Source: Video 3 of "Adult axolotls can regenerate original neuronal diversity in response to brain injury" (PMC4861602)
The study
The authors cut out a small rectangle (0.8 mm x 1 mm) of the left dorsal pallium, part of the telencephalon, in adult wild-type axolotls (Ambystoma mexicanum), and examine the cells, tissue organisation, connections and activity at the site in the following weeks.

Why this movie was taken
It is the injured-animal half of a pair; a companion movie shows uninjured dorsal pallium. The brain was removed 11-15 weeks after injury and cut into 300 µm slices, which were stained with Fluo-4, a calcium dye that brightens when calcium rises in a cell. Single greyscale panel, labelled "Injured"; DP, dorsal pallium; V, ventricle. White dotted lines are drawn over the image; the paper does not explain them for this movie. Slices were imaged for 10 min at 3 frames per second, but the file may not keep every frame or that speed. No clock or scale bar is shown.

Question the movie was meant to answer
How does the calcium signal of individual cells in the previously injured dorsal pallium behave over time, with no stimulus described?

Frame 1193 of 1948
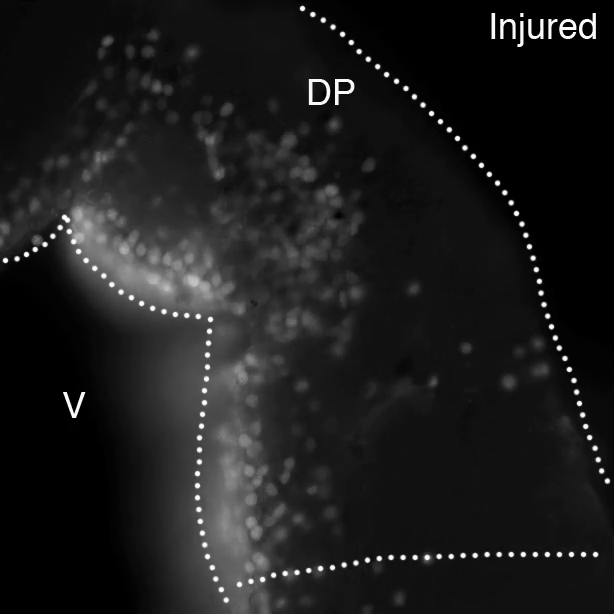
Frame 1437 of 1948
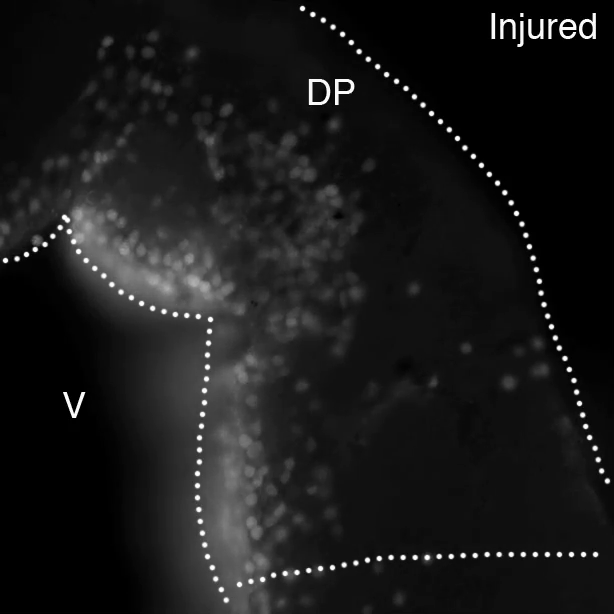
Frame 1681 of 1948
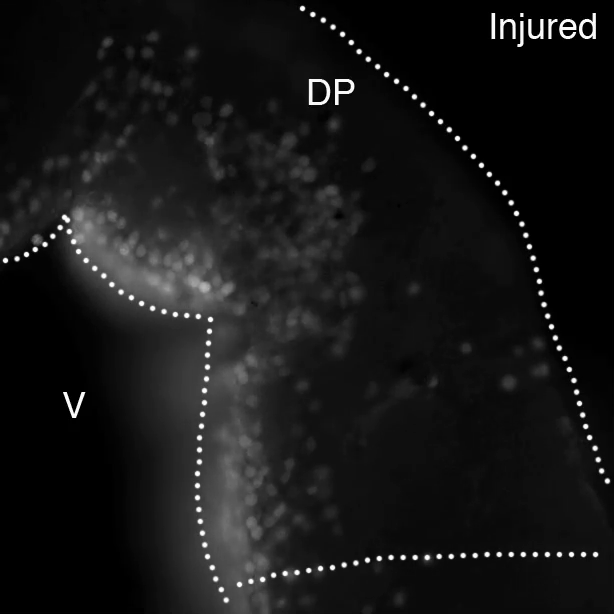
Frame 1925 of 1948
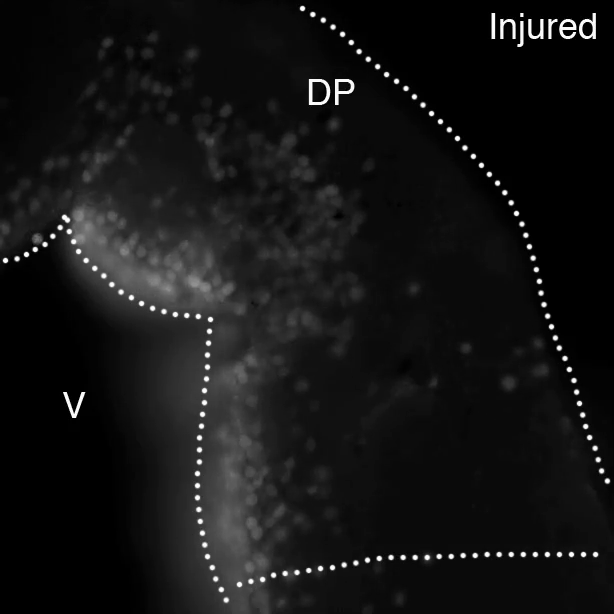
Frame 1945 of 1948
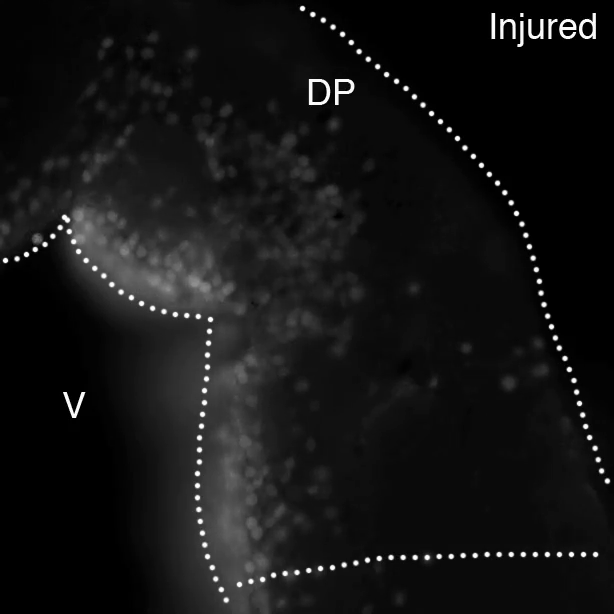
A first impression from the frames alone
One cell loses its dye while a brief halo lights its neighbours, about three minutes after its own calcium rise. Seen: the close-ups show this soma distinct at 1722, blurred into a brighter surround at 1778 and almost lost by 1833. The notes measured a halo from about 1757, a drop of about a third at 1765-1809, and an earlier episode in this cell from about 1213. Known: Fluo-4 is retained only while the membrane is intact, and calcium extrusion alone should not take a cell well below its resting level. Inference: the membrane fails, and either leaked dye binds extracellular calcium or released ATP, glutamate or potassium excites the neighbours. The halo starts slightly before the loss, so a local calcium response could come first. This may be a live view of one cell's death affecting its neighbours in repaired tissue.

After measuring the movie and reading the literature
One cell fades as its neighbours briefly light up
In a slice of repaired axolotl brain, one cell that had been bright for about three minutes faded from view within seconds, while a patch of tissue around it brightened briefly and then recovered; the cell may have died and alarmed its neighbours, but no test of death was made.

The event is real, and it is one event. Of 362 bright spots scanned in the injured slice, 3 lost their signal completely and permanently, and only this cell did so after a sustained bright plateau. It lies near the ventricular corner, fades between about frames 1761 and 1825 and does not return before the movie ends a minute or so later, while tissue around it brightens and dims again. Neighbours keep position and sharpness and the image does not shift.

No test of death exists in this file. Two measurements weaken the death reading. The fade, with a time constant of about 6 s, is not special: 8 of 26 transients in the same movie recover as fast or faster. And the cell was not distinguishable before about frame 500, though a bright neighbour confuses that measurement, so the claim that it fell below its resting level fails. What favours death is the sequence: gradual brightening, a step at frame 1213, three minutes of plateau, complete disappearance, and a disturbance centred on it. A live cell ending a long calcium plateau beside local activity remains a serious rival, at about 35%.

The halo starts on the soma and moves outwards, its front reaching 26-40 pixels 4-5 s after the inner rings. Its half-rise comes 12 frames earlier than a leak driven by the soma's loss would predict, and its peak integrated light is 2-4 times the soma's entire loss. The soma's own larger brightening at frame 1213 made no halo, so scattered light is not the cause. These favour a calcium response over spilled dye. But the same leak model explains 71% of the halo's time course, and the halo's fine detail matches the cell map barely better than chance, so leaked dye is disfavoured and not excluded.

In the uninjured movie, 0 of 15 loss candidates had such a flash. With a single positive event this says nothing about injury or regeneration; slicing or light damage could be responsible.

The paper reports only transient kinetics, and its calcium figure marks no such event; Figure 4 itself is patch-clamp only. Neighbour responses to one lysed cell are known from laser-lysed cultured astrocytes, where they depend largely on ATP. What remains new is an apparent case without deliberate lysis, preceded by a long bright plateau, in an axolotl brain slice. A death dye, a calcium-insensitive dye and apyrase would decide it.

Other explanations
1. A live cell ends a calcium plateau and returns to rest, the halo being local network or glial activity: about 35%. For: decay speed is ordinary; the cell was also not distinct before about f500. Against: the soma vanishes completely, only 3 of 362 spots do so permanently, and the halo is centred on it.
2. Halo is mainly leaked Fluo-4 binding outside calcium (a form of the death reading): about 25%. For: centred, spreads outward, follows loss rate with R2 0.71. Against: at f1761 the halo is at 58-87% of its peak, depending on the reference, when the fitted soma has lost about 7% and raw soma light has not fallen. Peak halo is 2-4 times the soma's whole loss (8,686 against 4,097 without a reference; 12,321 against 3,538 with the 45-65 px reference). Brightening of freed dye, dye lost below the focal plane or rising calcium masking early loss could narrow this gap, so it is disfavoured, not excluded.
3. An upstream disturbance (glutamate, potassium, a damaged process below the plane) raises the neighbours and then kills the cell: about 15%, overlapping the best explanation. The halo's lead of several seconds fits.
4. Focus, movement, bleaching or codec: under 5%.
5. Scattered light from the soma: no halo during its own larger brightening at f1213-1245.

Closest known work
PMC9364045 (opened), nearest: laser lysis of one cultured Fluo-4-loaded astrocyte gives transients in neighbours (width about 13 s), peaking later with distance, largely blocked by apyrase. Same: one cell lost, brief neighbour rise. Left as new: no deliberate lysis, a three-minute bright plateau beforehand, a halo that leads most of the loss, and adult axolotl brain slice; all in one event.
PMC5640625 (opened): mechanical touch of one cultured astrocyte gives a spreading wave, about 9 µm/s in the ATP-carried part. Differs: stimulus applied, no cell lost.
PMC11023258 (opened): laser membrane wounding of corneal cells gives neighbour waves. Differs: healable, induced, epithelium.
PMC13609470 (opened): links apoptotic retinal cells to the start of calcium waves. Differs: population scale.
PMC12177116 (opened): axolotl telencephalon culture with calcium imaging and propidium iodide viability; nothing of this kind in the passages returned.
PMC9313431 (abstract only): delayed calcium deregulation in excitotoxic rat neurons.

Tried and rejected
Decay speed as a sign of death: my first comparison used three transients (52-71 frames) and left out a fourth fitted cell at 339; with 26 fits, 8 are as fast as this loss, so the argument is withdrawn. 'Below resting level': not established. Cell-shaped halo: only marginal. Leak budget: depends on the reference, with the halo at 58% of peak at f1761 without normalisation and 77-87% with it.
A broad scan of losses gave mostly dim edge pixels among top hits. A bright-soma scan gave 127 candidates (injured) and 15 (uninjured), with this event first; counts not compared because brightness and bleaching differ. Four injured candidates with nominal halo excess above 0.056 (up to 0.209), plotted in a check, were independent transients in adjacent cells or ordinary decays. The f705-713 flash near x125,y243 has a one-step rise and no central cell lost; the uninjured f481-489 event is a many-cell burst. Checks returned nothing and were rerun in smaller form.

